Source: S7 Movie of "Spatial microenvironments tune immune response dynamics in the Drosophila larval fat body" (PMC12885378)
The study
The authors inject bacteria into living early third-instar Drosophila larvae and image the immune response of the fat body, testing what shapes where antimicrobial peptides are made. Among other things they examine circulation of the hemolymph, the insect's internal fluid, which the tubular heart (dorsal vessel) normally pumps from posterior to anterior.

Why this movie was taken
It follows injected bacteria in a larva whose heartbeat was eliminated by knocking down myosin heavy chain in the heart (NP1029-Gal4; UAS-Mhc-RNAi); another movie shows bacteria in a larva's blood flow. The bacteria are E. coli carrying tdTomato, a red fluorescent protein. Single panel, shown in false colour from dark purple (dim) to yellow-white (bright). No label identifies the individual bright structures. Anterior is to the left. Described as real time; 500 frames, with no printed clock and no stated frame interval or time after injection. Scale bar 250 µm.

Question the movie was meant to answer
How, if at all, do bacteria move in the hemolymph of a larva without a heartbeat?

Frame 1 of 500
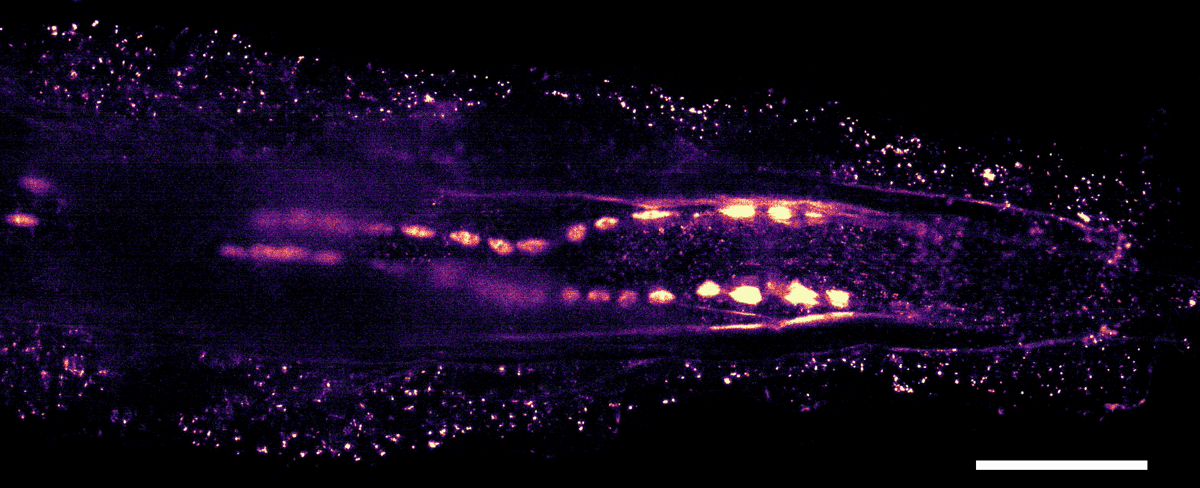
This is the open circulation of a *Drosophila* larva. The dorsal vessel, a contractile muscular tube, normally takes in hemolymph through valved openings in its wide posterior heart and drives it forward through the narrower aorta. The hemolymph then returns through the body cavity, bathing the fat body and carrying microbes and immune signals to it. Here heart muscle lacks myosin heavy chain, so the pump should be silenced. The tdTomato *E. coli* act as flow tracers, testing whether any transport remains, for example from body-wall movements.

The two rows of large, bright cells flanking the midline are probably pericardial nephrocytes, judged by position and size. In other work these cells endocytose hemolymph proteins, so their signal could be tdTomato shed by bacteria, though autofluorescence is possible. The rows sit farther apart posteriorly, consistent with the heart lying between them and perhaps relaxed wide, and fine speckles there could be bacteria or noise. The bright lengthwise strands farther out may be tracheal trunks or muscle edges. Many sharp puncta, probably bacteria, lie along both flanks, so tracer seems widely distributed; whether they are free, attached or inside blood cells is unresolved. One frame cannot show whether the heart is still or the hemolymph stagnant.

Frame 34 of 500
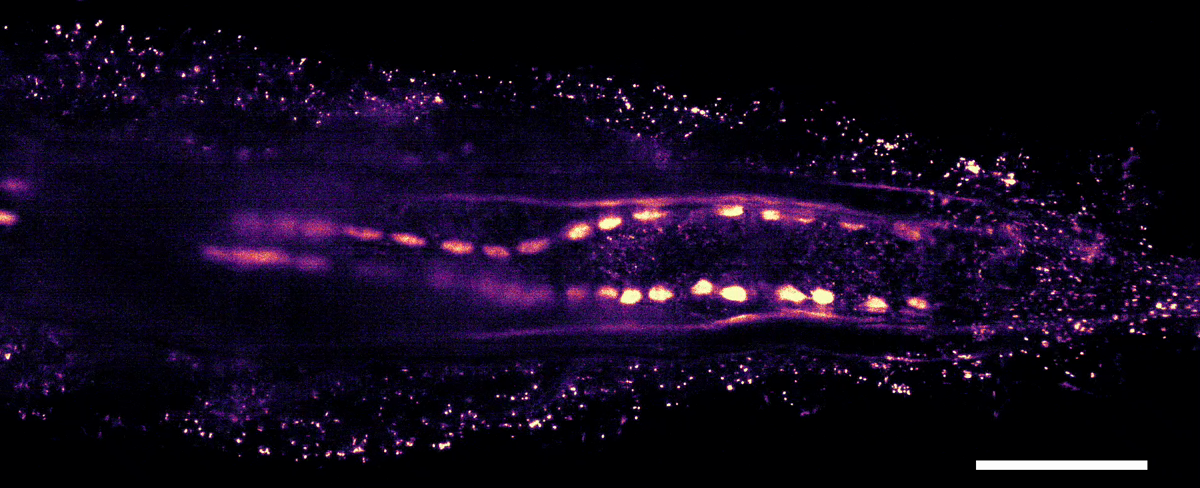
The body wall supplies the main motion here. For roughly the first half of the interval the organs hold still and the two nephrocyte rows keep their spacing. The mid-heart nephrocytes only quiver by about 1 µm every six frames or so, too faint and irregular here to call a beat; the anterior flank does not share it. That is little movement for a heart, as expected if its muscle lacks myosin. The most posterior nephrocytes then appear at the ends of both rows, most likely lifted into focus rather than newly fluorescent. The tail tissues change shape last. By the end the hindmost nephrocytes have moved forward by 20–40 µm and the most anterior by about 20 µm, while those at mid-heart have slipped about 10 µm backward, so the heart region is already shortening locally. Head and tail ends moving forward together fit the piston phase that opens a forward-crawling stride (PMC9199175), and such squeezing could push hemolymph without a pump.

The flank puncta keep the same pattern until the tail moves, so they are probably attached to tissue or held in sessile blood cells, making them weaker flow tracers than I first implied. The fine specks between the rows may include suspended bacteria, but they show no clear directional stream.

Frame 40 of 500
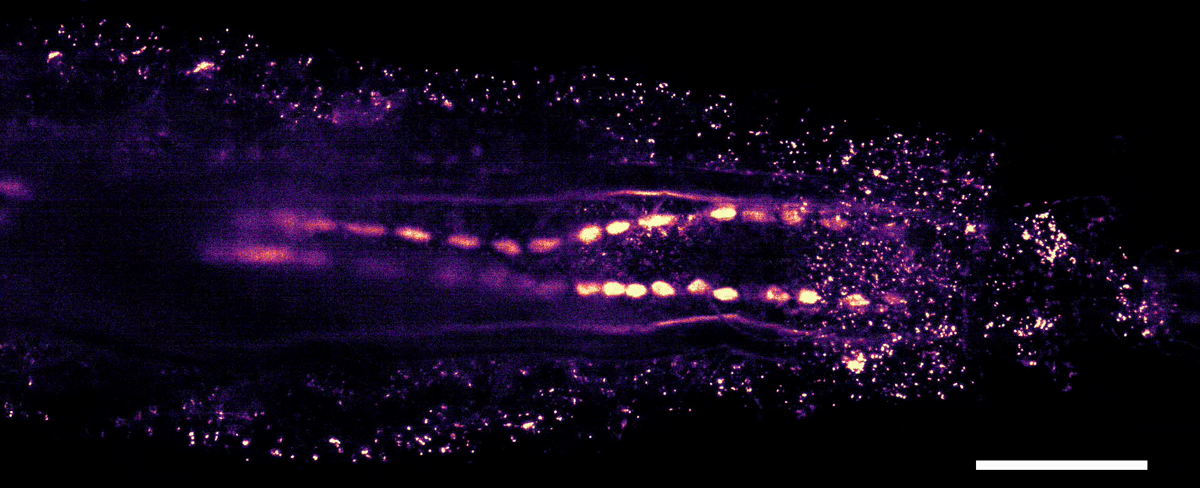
The body-wall contraction now advances from the tail into the hindmost heart region, carrying bacteria forward. The tail tissues pull in first, then slow in the last few frames. The posterior nephrocytes move forward and crowd together while those farther forward shift slightly backward, so the body is shortening locally rather than sliding as a whole.

A dense field of puncta, probably bacteria, sweeps over the hindmost nephrocytes, some briefly smeared along the body axis by fast motion. It spans both rows and the flanks, so it is not confined to the heart. Recognizable clusters travel intact with the tissue, suggesting many bacteria are attached or inside sessile blood cells; others may be hemolymph displaced by squeezing, and some may simply have entered focus.

The field stalls over the compressed region, and no stream continues forward between the rows. The rows narrow slightly in mid-heart, but once and together with the contraction, more like passive deformation than a beat.

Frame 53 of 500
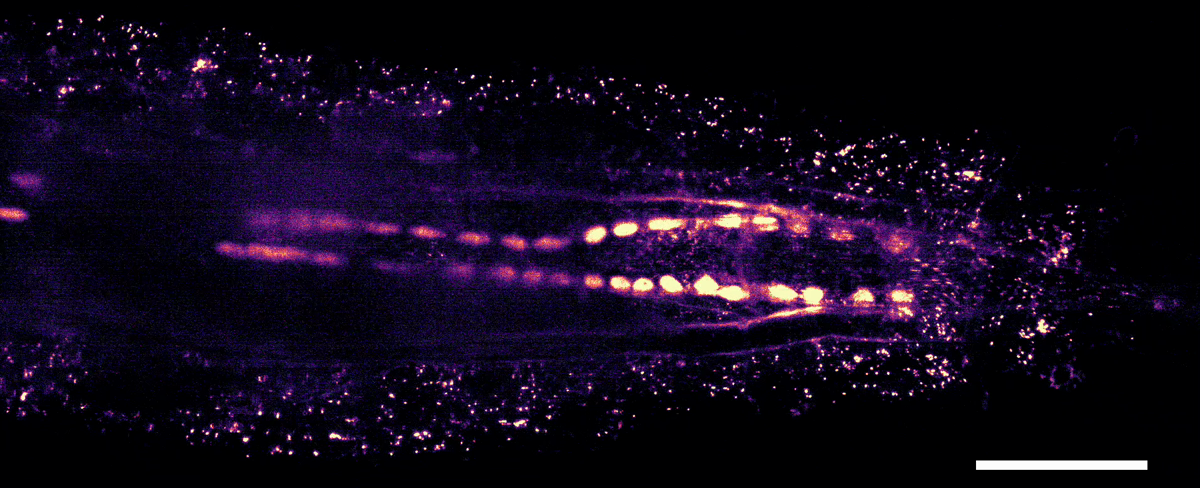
The tail-led contraction stalls and then begins to relax, and the heart still contributes no visible pumping. For most of the interval, the hindmost nephrocytes and a conspicuous cluster of puncta beside them stay almost in place. Late on, the nephrocyte rows slip slightly backward, consistent with the shortened tail re-extending. The gap between the rows narrows modestly and does not reopen, which fits passive deformation better than a beat.

The bacterial field over the posterior heart thins largely in place, with no stream leaving forward between the rows, while the underlying nephrocytes and lengthwise strands sharpen. The body is therefore probably moving through focus, taking a superficial layer of puncta out of view. These bacteria may be held beneath the body wall, perhaps in sessile hemocytes. This weakens my earlier suggestion that the sweep included displaced hemolymph: most of it was probably tissue carrying attached bacteria. A few smeared puncta near the tail at the end show brief fast motion, but not sustained circulation.

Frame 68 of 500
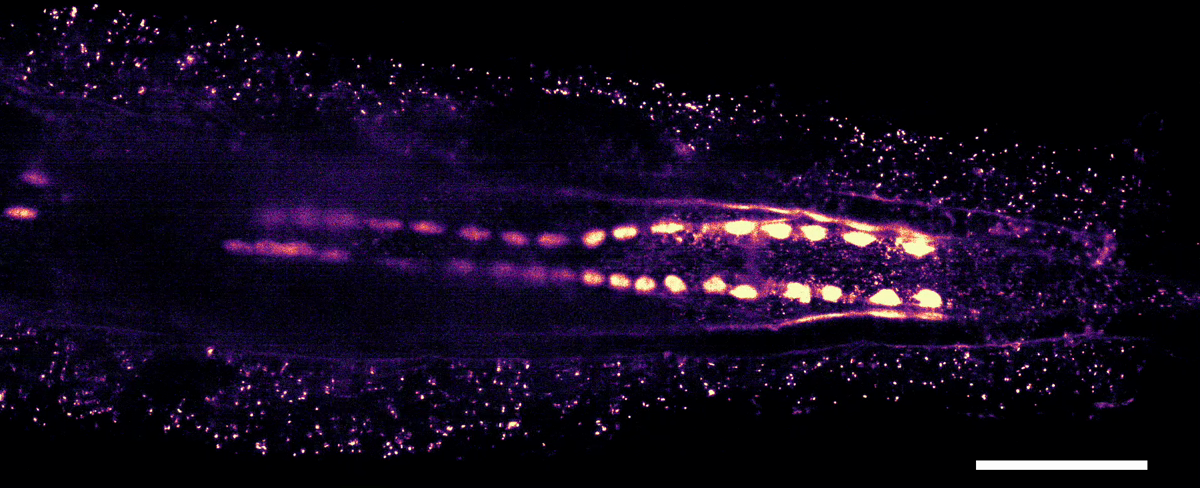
The body wall relaxes and the tail re-extends, stretching the posterior heart region back out without any pumping. The hindmost nephrocytes slide backward and spread apart, whereas those farther forward hardly move, so the tissue is lengthening locally, the reverse of the earlier compression. Most of this recoil is over within the first third of the interval, and the rest is a slow creep. The kinked lengthwise strands straighten, and the hindmost nephrocytes sharpen, probably because they return to focus. The gap between the rows stays nearly constant, with no sign of a beat.

During the fast phase, puncta just behind the heart are smeared along the body axis while many flank puncta stay sharp. Some are therefore probably suspended bacteria sloshing as the tail refills, so my last note may have discounted displaced hemolymph too strongly. The smearing disappears as the tissue slows. Afterward, the specks between the rows, including groups beside the nephrocytes, show no clear stream: any flow appears brief and tied to body movement.

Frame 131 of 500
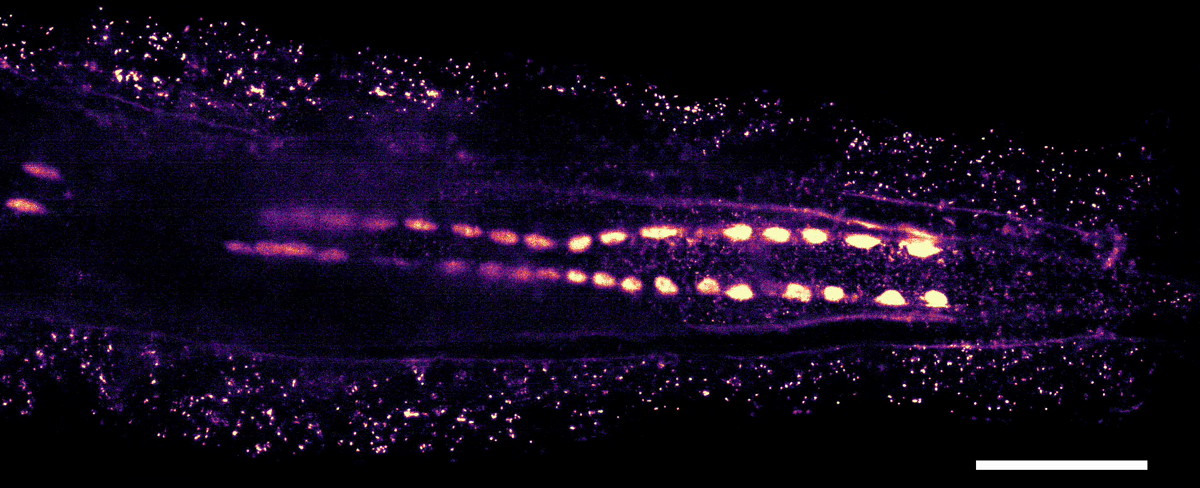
The larva is now almost at rest, and with the body wall quiet a faint rhythm shows in the heart region. The nephrocyte rows rock along the body axis, and tissue just behind the heart rocks with them, by about 2 µm in each cycle, once every six frames or so. The anterior flanks do not share it, so it is not shaking of the whole animal. It could be residual beating of a heart whose muscle contraction is nearly abolished, or another pulsing organ tugging on it; the rows barely change their spacing, so this is far from a normal stroke.

The hindmost nephrocytes creep slightly backward as the tail finishes re-extending. Around midway through the interval, the mid-body nephrocytes make one small forward step and stay there, while those farther forward move less and those at the rear hardly at all. Tissue is therefore shortening ahead of them and stretching behind, most likely from a weak local body-wall contraction. Bright clusters of puncta appear in the anterior flank at the same time and persist, probably lifted into focus with the tissue.

Posterior flank puncta, including a distinctive ring-like group, keep their arrangement, supporting attachment or capture in sessile blood cells. Fine specks between the rows remain without any obvious stream: the rhythm shakes the tissue without visibly moving bacteria onward.

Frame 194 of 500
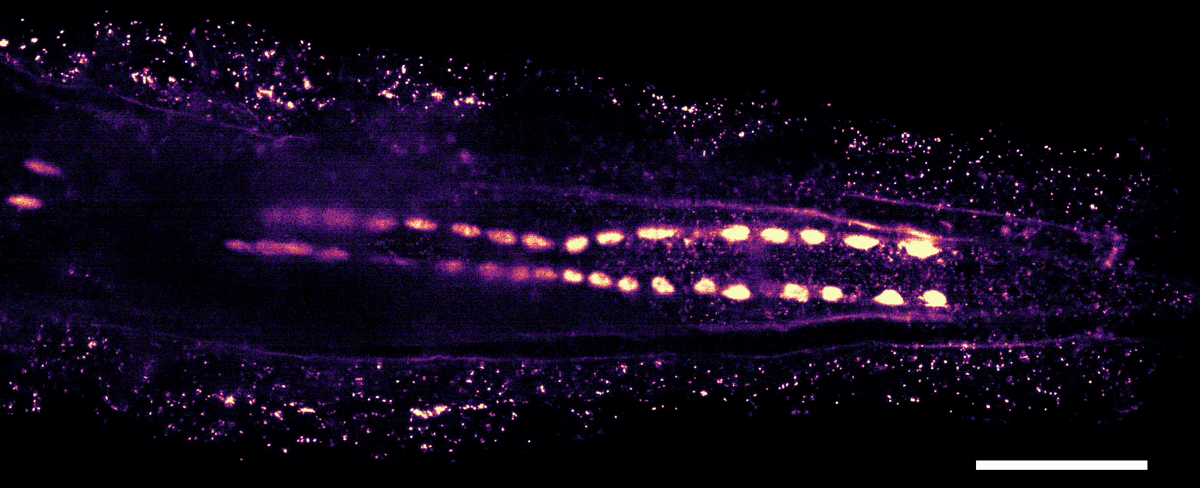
The body wall makes one small local adjustment and then the larva goes quiet, with bacteria held in place while the heart region keeps its faint rhythm. Early in the interval, puncta in the anterior half of one flank rearrange: elongated clusters and short files of bacteria sharpen there, while puncta farther back on that flank thin out. The pattern then persists almost unchanged for the last two thirds of the interval. The mid-body nephrocytes slip forward by about 10 µm and the others barely move, so this was probably a slight twitch or roll that brought another layer of that flank into focus, rather than delivery of new bacteria. The lasting clusters and files suggest bacteria attached along muscle edges or held in sessile hemocytes, though no marker distinguishes these.

The gap between the nephrocyte rows stays constant apart from the tiny tremor, still about one cycle every six frames. Just behind the heart, the two sides of the body move apart and together in time with it by about 1 µm each, as if a small pressure pulse reached them. The specks between the rows form no forward stream, so whatever drives this tremor moves no visible bacteria along the vessel.

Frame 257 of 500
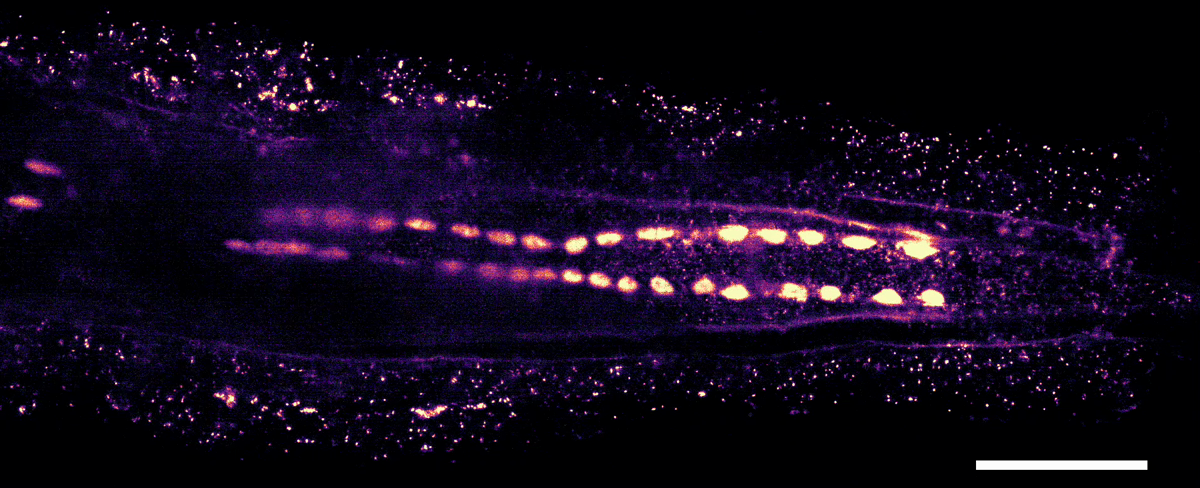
The larva stays at rest, and without body-wall movement nothing carries the bacteria along. The nephrocyte rows keep their spacing in every part of the heart and aorta and hold almost the same position, except for the continuing tremor of about 2 µm, one cycle every six frames or so, in the heart region and the tissue behind it. Its regularity over many cycles fits weak residual beating better than body-wall twitching, although another pulsing organ cannot be excluded.

In both flanks the elongated clusters and most recognizable puncta keep their places. This strengthens the case that these bacteria are attached or held in sessile hemocytes, since freely suspended cells in moving hemolymph would have rearranged. A few faint puncta near the anterior midline fade where they are, and some tissue behind the heart becomes slightly clearer; both probably reflect slow settling through focus rather than bacterial transport or killing.

Fine specks between the posterior rows also stay put: individual specks can be followed in the same places through this stretch, rocking only with the tissue. Either they adhere to the heart and its surroundings, or the hemolymph there is stagnant enough to leave suspended bacteria in place. In both cases the tremor produces no net flow here.

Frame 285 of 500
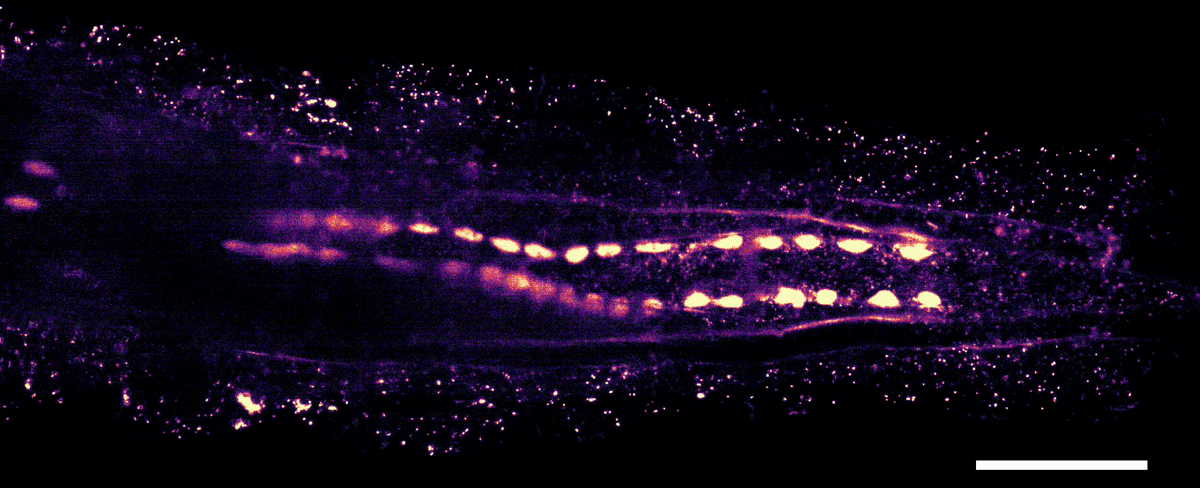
The body wall ends the rest, this time from the anterior half, and the heart is deformed with it. The organs stay still at first; then bacteria in both anterior flanks crowd into compact clusters while the nephrocytes barely move, probably because body-wall muscle shortens there and draws attached bacteria together, with some change of focus.

Only in the last few frames does the front of the heart shift. One nephrocyte row bows outward by roughly a cell length and blurs, while the opposite row shifts less, toward the same side. The gap therefore widens there, but hardly changes at the rear, where both rows move sideways together. This lopsided shift fits a twist, or gut or fat body pushed from below, better than a heartbeat; displaced hemolymph swelling the slack tube is possible.

Specks persist between the posterior rows without a clear forward stream, so the movement has not visibly restored circulation.

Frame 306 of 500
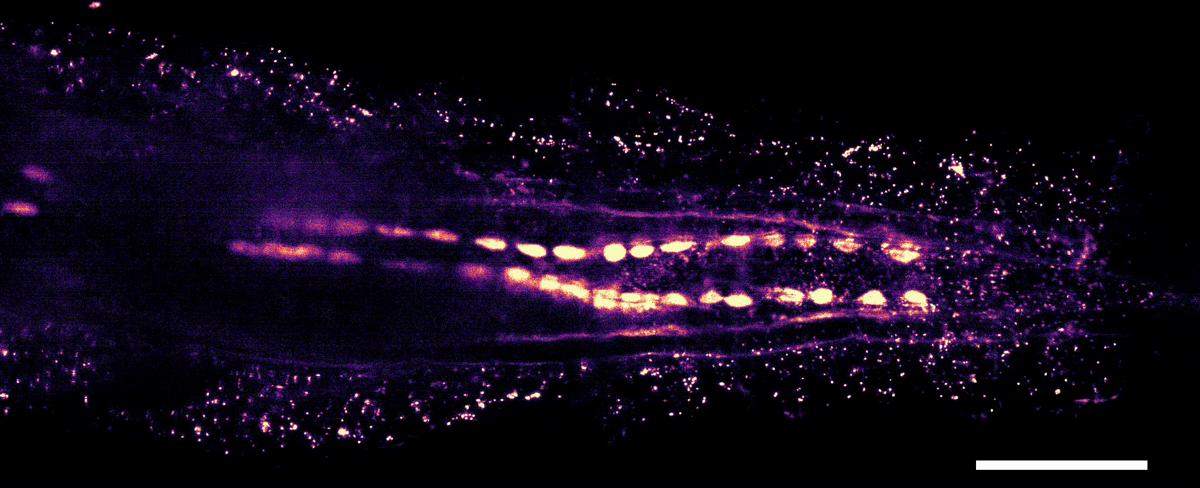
The body wall now seems to pass its contraction backward, from the anterior half toward the tail, squeezing the heart region along the way. The bowed nephrocyte row first brightens and then sharpens, most likely returning to focus rather than taking up more tdTomato. The mid-body nephrocytes then slide backward at increasing speed while the hindmost creep forward and the most anterior hardly move. The heart between them is therefore shortening, and some nephrocytes crowd or overlap in the row that had bowed.

In the flanks, the compact anterior clusters of bacteria spread apart as new ones form farther back. This fits attached bacteria being gathered by a travelling contraction, probably a head-to-tail wave like that of backward crawling in other larvae.

The widened gap narrows again as the tissue shifts. That single, lopsided cycle still favours passive deformation over a beat. More specks become visible between the rows, but they form no clear stream, so any hemolymph displacement is probably local.

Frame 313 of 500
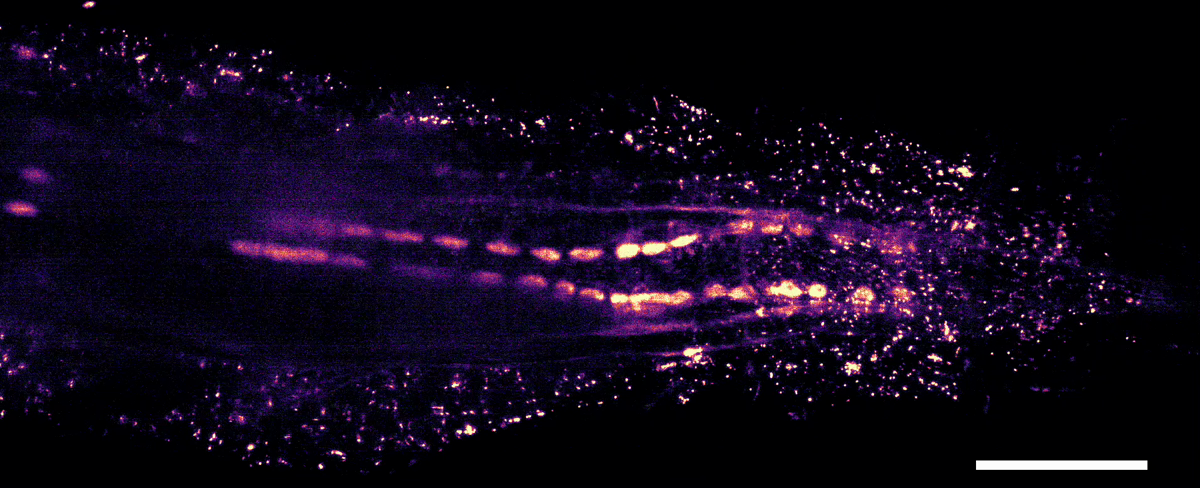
The contraction continues backward into the rear of the heart while the region ahead relaxes, supporting a head-to-tail body-wall wave. Mid-body nephrocytes slide backward as the hindmost move forward, so the tissue between them shortens. Farther forward, cells that had crowded and blurred together in one row separate again, probably as that segment re-lengthens and returns to focus.

Compact clusters of bacteria form in the flanks beside the shortening heart, and a denser field of puncta gathers around the hindmost nephrocytes. Those cells dim as tail tissue is drawn in, most likely because they leave focus rather than lose label. Attached bacteria being bunched by the body wall would explain this better than circulation, although displaced hemolymph could add some.

Near the rear, one nephrocyte row bows outward and the other shifts less, toward the same side, widening the gap slightly. This lopsided deformation accompanies the wave, favouring passive distortion over a beat. No forward stream appears between the rows.

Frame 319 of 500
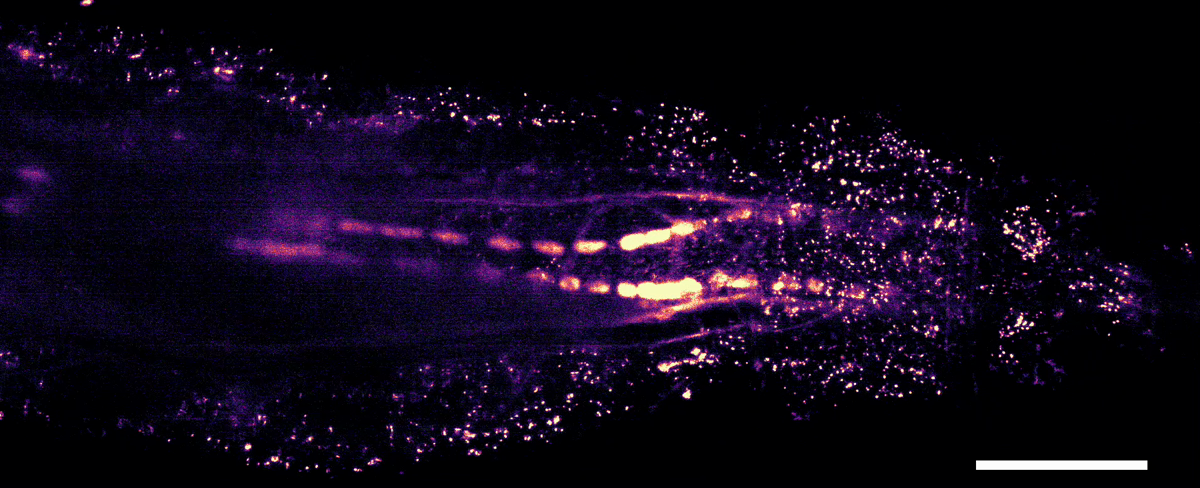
The body-wall wave now reaches the tail, while the heart is carried along without visibly pumping. A dark crease, probably a segment fold, forms across the body just behind the heart. Beyond it, scattered tail bacteria gather into compact clusters. At the same time, clusters in the flank beside the rear heart loosen. This handover from one segment to the next strengthens the case for a head-to-tail wave bunching attached bacteria.

The mid-heart nephrocytes are almost stationary along the body, and only the hindmost still creep forward, so shortening has moved to the rear. Those last cells dim while the mid-heart cells brighten and merge, most likely because the tissue tilts through focus and the cells crowd together.

Both rows shift sideways together with their gap unchanged, as expected for passive displacement. Bacteria thicken over the rear heart, mostly as sharp points, but form no forward stream; some could be displaced hemolymph pooling locally.

